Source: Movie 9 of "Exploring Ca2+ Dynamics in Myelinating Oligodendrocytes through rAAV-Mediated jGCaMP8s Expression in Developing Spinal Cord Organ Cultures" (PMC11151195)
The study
The authors build a viral vector (Olig001 capsid) that expresses the calcium indicator jGCaMP8s under the myelin basic protein promoter, and use it to film calcium in myelinating oligodendrocytes, in primary cultures and in organotypic spinal cord slices from C57BL/6J mouse embryos.

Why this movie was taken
It belongs to a longitudinal series in which the same field of one slice was filmed at 14, 16 and 21 days in vitro (DIV). This is taken to be the DIV21 recording, from its place in the caption; no label is printed. The slice was infected at DIV7 and perfused at room temperature with standard extracellular solution; no drug is stated. Single grey channel: jGCaMP8s, brighter when calcium rises, in oligodendrocyte cell bodies and processes. Widefield fluorescence, 40x objective, exposure 0.5 to 2 s. Frame interval and playback speed are not given for this file, and most frames appear twice. No clock or scale bar; the methods give fields of 680 x 680 µm.

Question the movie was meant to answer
At this culture age, does calcium in the oligodendrocytes change over time, where in the cells, and how large and how long are any changes?

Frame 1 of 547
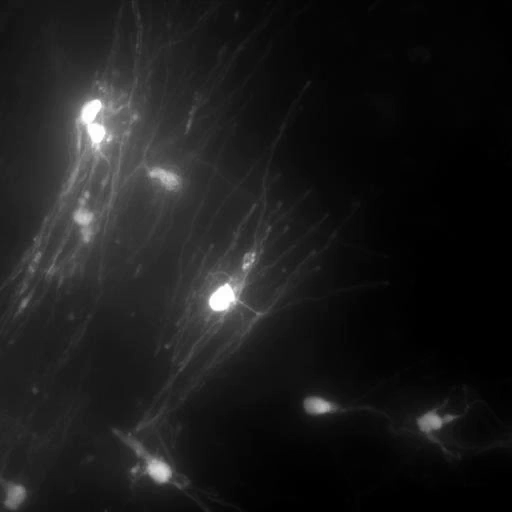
Oligodendrocytes in this spinal cord slice are extending arbors of long, thin processes, and jGCaMP8s, driven by the myelin basic protein promoter, reports calcium throughout these cells. A mature oligodendrocyte sends out fine stalks that feed many sheaths, each wrapping a stretch of axon. In the central cell, one stalk leaves the soma and branches, and long, nearly parallel strands extend on both sides. Such alignment suggests sheaths or processes following an axon tract, although axons are unlabelled and wrapping cannot be confirmed here. The pair of touching somata sits among a similar bundle, whereas several dimmer cells show only a few processes, so they may be less mature, less healthy or partly out of focus.

In other work, oligodendrocyte calcium rises through membrane entry or release from internal stores, sometimes in single sheaths without the soma, and can influence sheath growth or retraction. The recording asks whether such events still arise spontaneously at this age, and whether they stay local or involve whole cells.

For now this is only a baseline. The three brightest somata could hold more calcium or simply more indicator, and they look saturated, which could hide further rises. The dimmer processes and somata have more room to reveal changes.

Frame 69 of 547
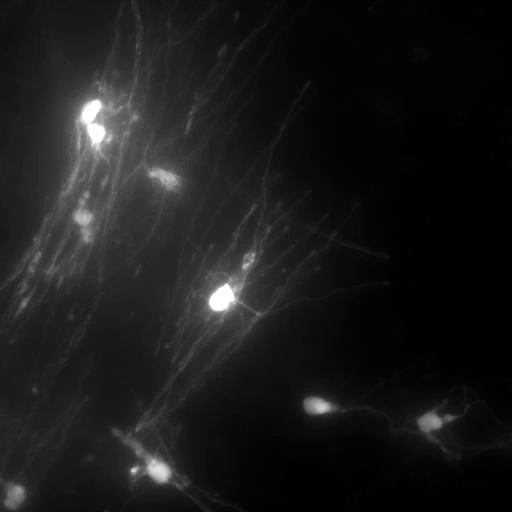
The lower oligodendrocyte is probably raising calcium in one small compartment. A rounded swelling on a short side process next to its soma more than doubles its jGCaMP8s signal over its surroundings between about frames 50 and 62, then stays up. It keeps the same width and position, whereas a swelling coming into focus should narrow. The soma and stout process gain little over the same interval, so entry or store release seems to be local, with calcium held in the swelling by its thin connection.

The nearer of the two lower-right cells also changes. Its soma gains about 10%, most steeply around frames 40 to 47 at the end that gives off the process, where part of the gain fades again by frame 69. This may be a small somatic rise.

A thin strand crossing the outer edge of the central cell's arbor, barely detectable at first, brightens over the first half of the interval and stays up, while a nearby strand weakens. Fibres at different depths can change oppositely, so focus explains this strand as well as calcium does. No process clearly grows or retracts.

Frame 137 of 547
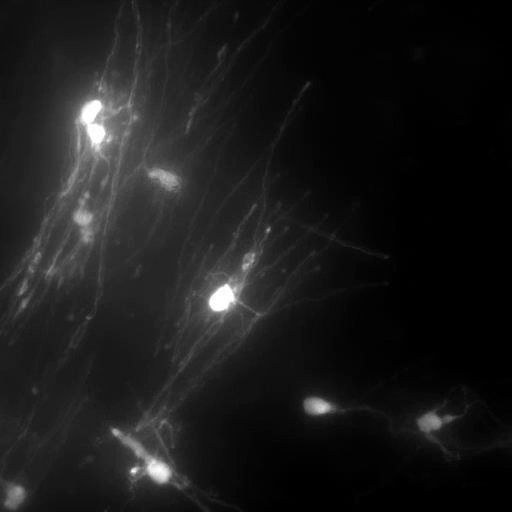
Calcium is probably rising through more of the lower oligodendrocyte. The blunt tip of its stout process nearly triples its jGCaMP8s signal over background, the shaft gains about half, and the soma gains about a tenth. The process keeps its width, and the light from the whole cell and its surroundings grows by more than a third. Changing focus would mainly redistribute that light, so sustained calcium entry or slow store release fits better. The side swelling, already raised, adds only a little more.

The swollen end of one strand near the central soma gives the briefest change: it brightens to about frame 92, falls part of the way back by about frame 115, then climbs again. This looks like a local transient followed by a second rise, although the end also sharpens slightly.

A long process passing the paired cells gains signal along its length, including a bright kink. Focus is a strong explanation here and for the hooked fibre beside the lower cell, which was already faintly present and has not grown. The right-hand somata change by only a few percent, so there is no sign of a shared event.

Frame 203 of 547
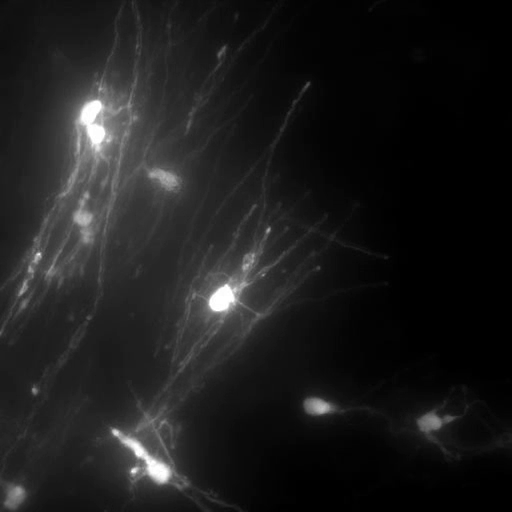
The lower oligodendrocyte's calcium rise is now strong and no longer confined to one tip. The jGCaMP8s signal of the shaft doubles, climbing to the base, and the soma brightens to near saturation. The process does not narrow, and total light from the cell grows by about a third, which focus alone would not produce. A thick process with an open connection to the soma should let calcium spread or rise jointly, unlike the thin stalks of the central cell. Sustained entry or store release could drive this, and a slow overload in a stressed cell is possible.

A separate round bead, lying beside the far part of the long descending process, triples its signal between about frames 175 and 205 at unchanged size, so it is probably a second compartment with its own calcium rise. Swellings in the paired cells' bundle and one strand of the central cell also brighten, the strand mostly between frames 140 and 165, while other strands fade. These could be local calcium or depth.

The near lower-right soma loses a little signal, so the lower cell's rise is not a field-wide change. Nothing clearly extends or retracts.

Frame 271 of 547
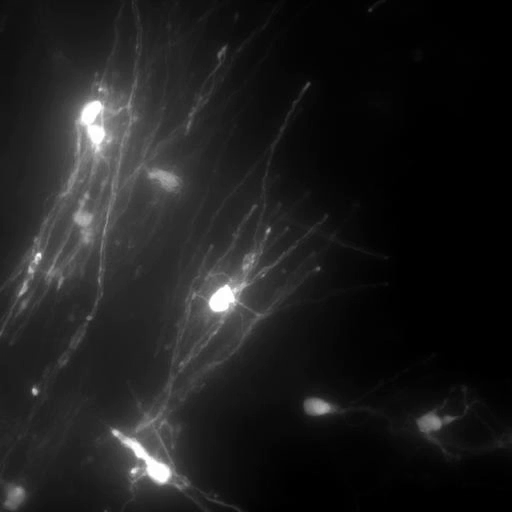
The lower oligodendrocyte probably holds its calcium high. The tip of its stout process stops rising, which is informative because the tip is not saturated. The soma and base gain further, their saturated area spreads, and light from the whole cell grows by about another 15%. So the process has reached a plateau while calcium in the soma may still be climbing. The hooked fibre beside it softens slightly.

The round bead beside the long descending process nearly doubles its signal again without changing size, a local calcium rise rather than a change of focus. The descending process itself brightens, most steeply after about frame 245, and sharpens into two parallel edges with a dimmer centre, as expected of cytoplasm along the borders of a sheath. Both calcium and focus may contribute there. The process runs on past the bead, so the bead is not its end.

Depth probably explains the central cell's strands below the soma, which sharpen into converging paths, including a curved one continuing from the stalk, while some outer strands dim. A faint process appearing near the two lower-right cells also looks pre-existing. The nearer of those somata loses about 7%. No travelling wave or clear growth is evident.

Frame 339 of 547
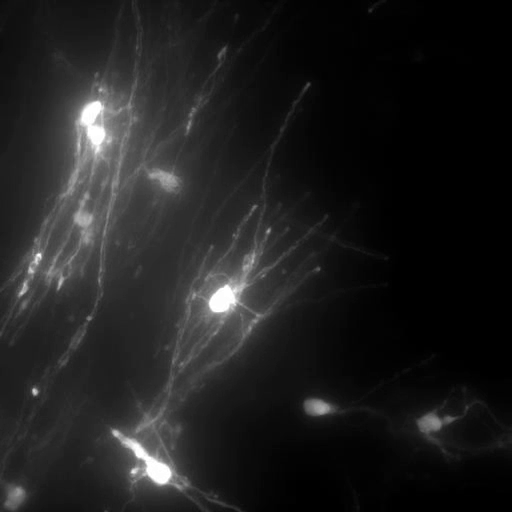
A process in the paired cells' bundle probably raises its calcium locally. A short, tapered swelling brightens early in the interval and stays bright, while the rounded body nearby barely changes. The thin strand leading into it shows more clearly later, either by spread from the swelling or by coming into focus.

The lower oligodendrocyte begins to recover in one part only. The tip of its stout process loses about 8% of its signal at unchanged width, while the soma stays saturated and its thin processes on the other side gain. Calcium may be cleared first from the process, where membrane is plentiful relative to volume, although the soma's clipping hides its own course. The round bead beside the descending process peaks at about frame 305 and then levels off.

The central cell's stalk brightens by about a fifth without changing width, and light around its soma grows by about 12%, so calcium may be rising in this cell too. The curved process just beyond the stalk's branch point also gains, but it sharpens, as does the looping process of the far right cell, so focus remains likely there. The right-hand somata stay steady, so nothing suggests a shared, whole-network event.

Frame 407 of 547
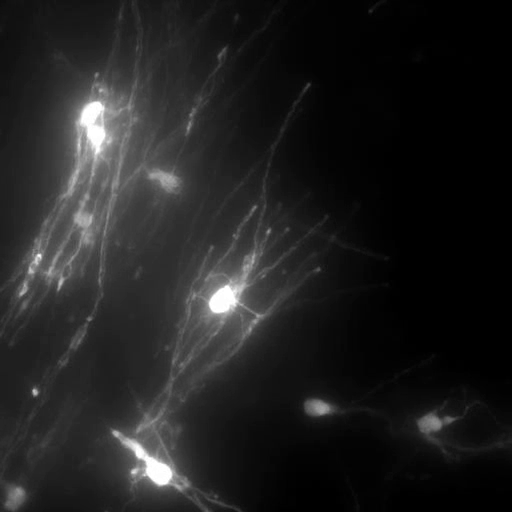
Calcium is probably rising across one or both of the paired oligodendrocytes. The lower soma's jGCaMP8s signal strengthens, the saturated area grows by about a tenth and light around the pair by about 7%. Several strands leaving the pair brighten, most of them gradually, but one strand in the bundle gains about a quarter within some ten frames at the very start of the interval, the fastest change here. Because the somata touch and their processes overlap, the source cell cannot be assigned. A joint gain in soma and proximal processes would fit sustained entry or store release shared through open cytoplasm. The rounded body barely changes, and strands also sharpen, so focus may contribute.

The lower oligodendrocyte's stout process keeps losing signal, about 12% at its tip, with no change in width. That points to partial calcium recovery rather than loss of focus, while its soma stays saturated. The bead beside the descending process also falls by about a tenth at the same size.

The central cell's stalk gains another 15% at constant width, so a modest rise there may be continuing. The nearer right-hand soma slips by about 5% and the far one by even less, so there is no evidence of a network-wide event.

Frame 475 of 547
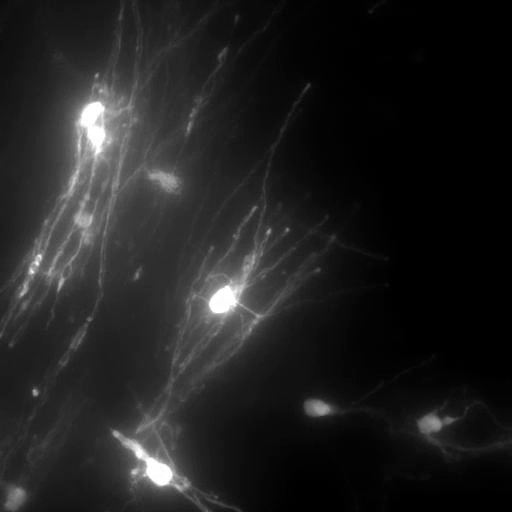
The lower oligodendrocyte's process and the bead beside the descending process continue to lose calcium, while no clear new rise begins. The process tip falls by about 8% and the bead by about 20%, both at unchanged width, so partial recovery explains this better than focus. The soma stays saturated and its own recovery cannot be followed.

Most other differences fit processes at different depths moving through focus. In the central cell, a strand ending in a swelling becomes distinct while an adjacent strand dims. A small isolated fragment between the two arbors gradually sharpens and brightens by more than half, and a fine process above the paired cells clears. In the chain of swellings in the paired cells' bundle, one spot brightens over about 15 frames, but it also narrows and shifts, so it is probably another part of the chain coming into view.

A thin thread emerges beyond the tapered swelling in that bundle about midway. It becomes visible along its length rather than advancing from one end, and traces of it were there before, so it did not grow. The swelling therefore probably lies along a longer process. The right-hand somata change by only a few percent, with no shared or travelling response.

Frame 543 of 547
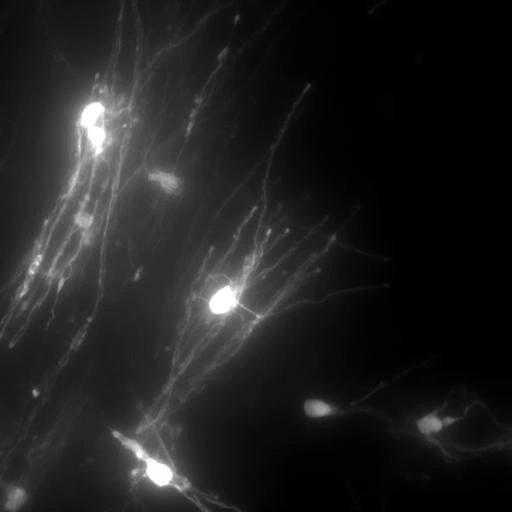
One branch of the central oligodendrocyte's stalk may be raising calcium in the strands it feeds. The long process curving out from the branch point gradually gains jGCaMP8s signal along its length, while its faint tip was already in place, so it has not grown. A neighbouring strand that ends in a swelling more than doubles its weak signal over background. The stalk itself shows no measurable change and the soma is saturated. Focus remains a good explanation, because other strands in the arbor dim. Near the two lower-right cells, a fine process brightens in its near part as its far part fades, as expected of a tilted fibre crossing the focal plane.

The lower oligodendrocyte's process tip falls by about another 9%, again at unchanged width. It has now lost nearly half of what it gained, which supports partial calcium recovery. The bead beside the descending process also keeps falling.

Across the recording, these cells show mostly slow, local changes that begin at different times, with no travelling wave or shared response. The lower cell's rise, from side swelling and process to soma, is the best supported, and the bead shows the clearest rise and partial fall.

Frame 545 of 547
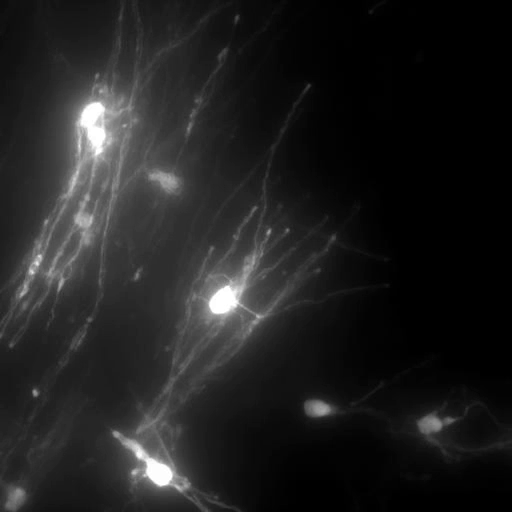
The oligodendrocytes hold their calcium steady over this very short step, which spans about one new exposure because most frames are repeated. The central cell's long outer process, its neighbouring strands and their swollen ends keep the same jGCaMP8s signal, as do the unsaturated right-hand somata and the lower cell's stout process.

The branch that had been gaining signal from the central cell's stalk shows no further measurable rise. That is compatible with the slow change described before, whether from calcium or focus, because a gradual trend would barely move in one exposure. So this step neither supports nor weakens either reading. It shows only that no abrupt rise occurs in the measurable processes and somata between these two frames. Saturation still hides any change in the brightest somata.

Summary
Oligodendrocytes in this slice feed long, nearly parallel processes or sheaths through thin stalks, so calcium could differ between one process and the next. The lower oligodendrocyte gave the strongest rise. A swelling on its side process more than doubled over background by about frame 62, the tip of its stout process followed and had nearly quadrupled by about frame 200, and the shaft and soma climbed to near saturation by about frame 205. Light from the whole cell grew about 2.5-fold by frame 407. The process then lost nearly half of its gain by frame 543, while the soma stayed clipped. A round bead beside the long descending process rose five- to sixfold over background between about frames 175 and 305, then lost over 40% of that gain. One strand end near the central soma rose, dipped and rose again between frames 75 and 165. The central cell's stalk gained over a third between frames 271 and 407. Focus drifted as well, and probably explains many thin fibres. No process clearly grew or retracted. The nearer lower-right soma gained about 10% early, then fell about 20% below that level. Real elapsed times are unknown.

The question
Yes, calcium probably changes here, slowly and locally, at different times in different compartments, with no travelling wave or shared event. The best evidence is the lower cell (frames 1, 69, 137, 203, 339, 543) and the bead (frames 170, 203, 305, 543): both brightened and dimmed without changing width, and the cell's total light grew, which changing focus would not produce. The only brief candidates are small: the strand end near frame 92 and part of the near right soma near frame 47. Thin strands are less certain because their sharpness changed too. True sizes are underestimated where somata saturate, and durations can be given only in frames: onsets of roughly 10 to 150, lasting hundreds, most without full recovery. One recording cannot show an effect of age.

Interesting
The lower cell's rise may not be spontaneous. In the DIV16 recording of this series, a cell of the same shape in the same place also brightened steadily, about fourfold in total light. Two slow rises during filming could reflect a response to light or perfusion, or a vulnerable cell. Cultured oligodendrocytes are known to make local process transients without the soma, through store-operated entry and store release (PMC7438061), unlike this whole-cell rise. My confidence is low to moderate. Imaging with varied light doses, a calcium-insensitive marker, a death dye and blockers of entry or store release would separate these.

Many of the central cell's strands end in small bright swellings, clear at frames 475 and 545. They could be cytoplasm-rich sheath ends, or bulbs of growing or retracting processes. I am confident of the swellings, not their identity. Staining for myelin basic protein, Caspr and axons, with later imaging of the same ends, would test this. The descending process shows two bright edges with a dimmer centre at frames 271 to 407, which would fit a sheath seen from the side.

A pocked body beside the central soma shows dark holes at frames 1 and 137. It could be vacuolated cytoplasm, engulfed debris or a piece of disrupted myelin. It blurs later, while strands around it sharpen, which is good evidence that focus moved. My confidence in its identity is low. Confocal stacks with membrane and lysosome markers, or correlative electron microscopy, would identify it.

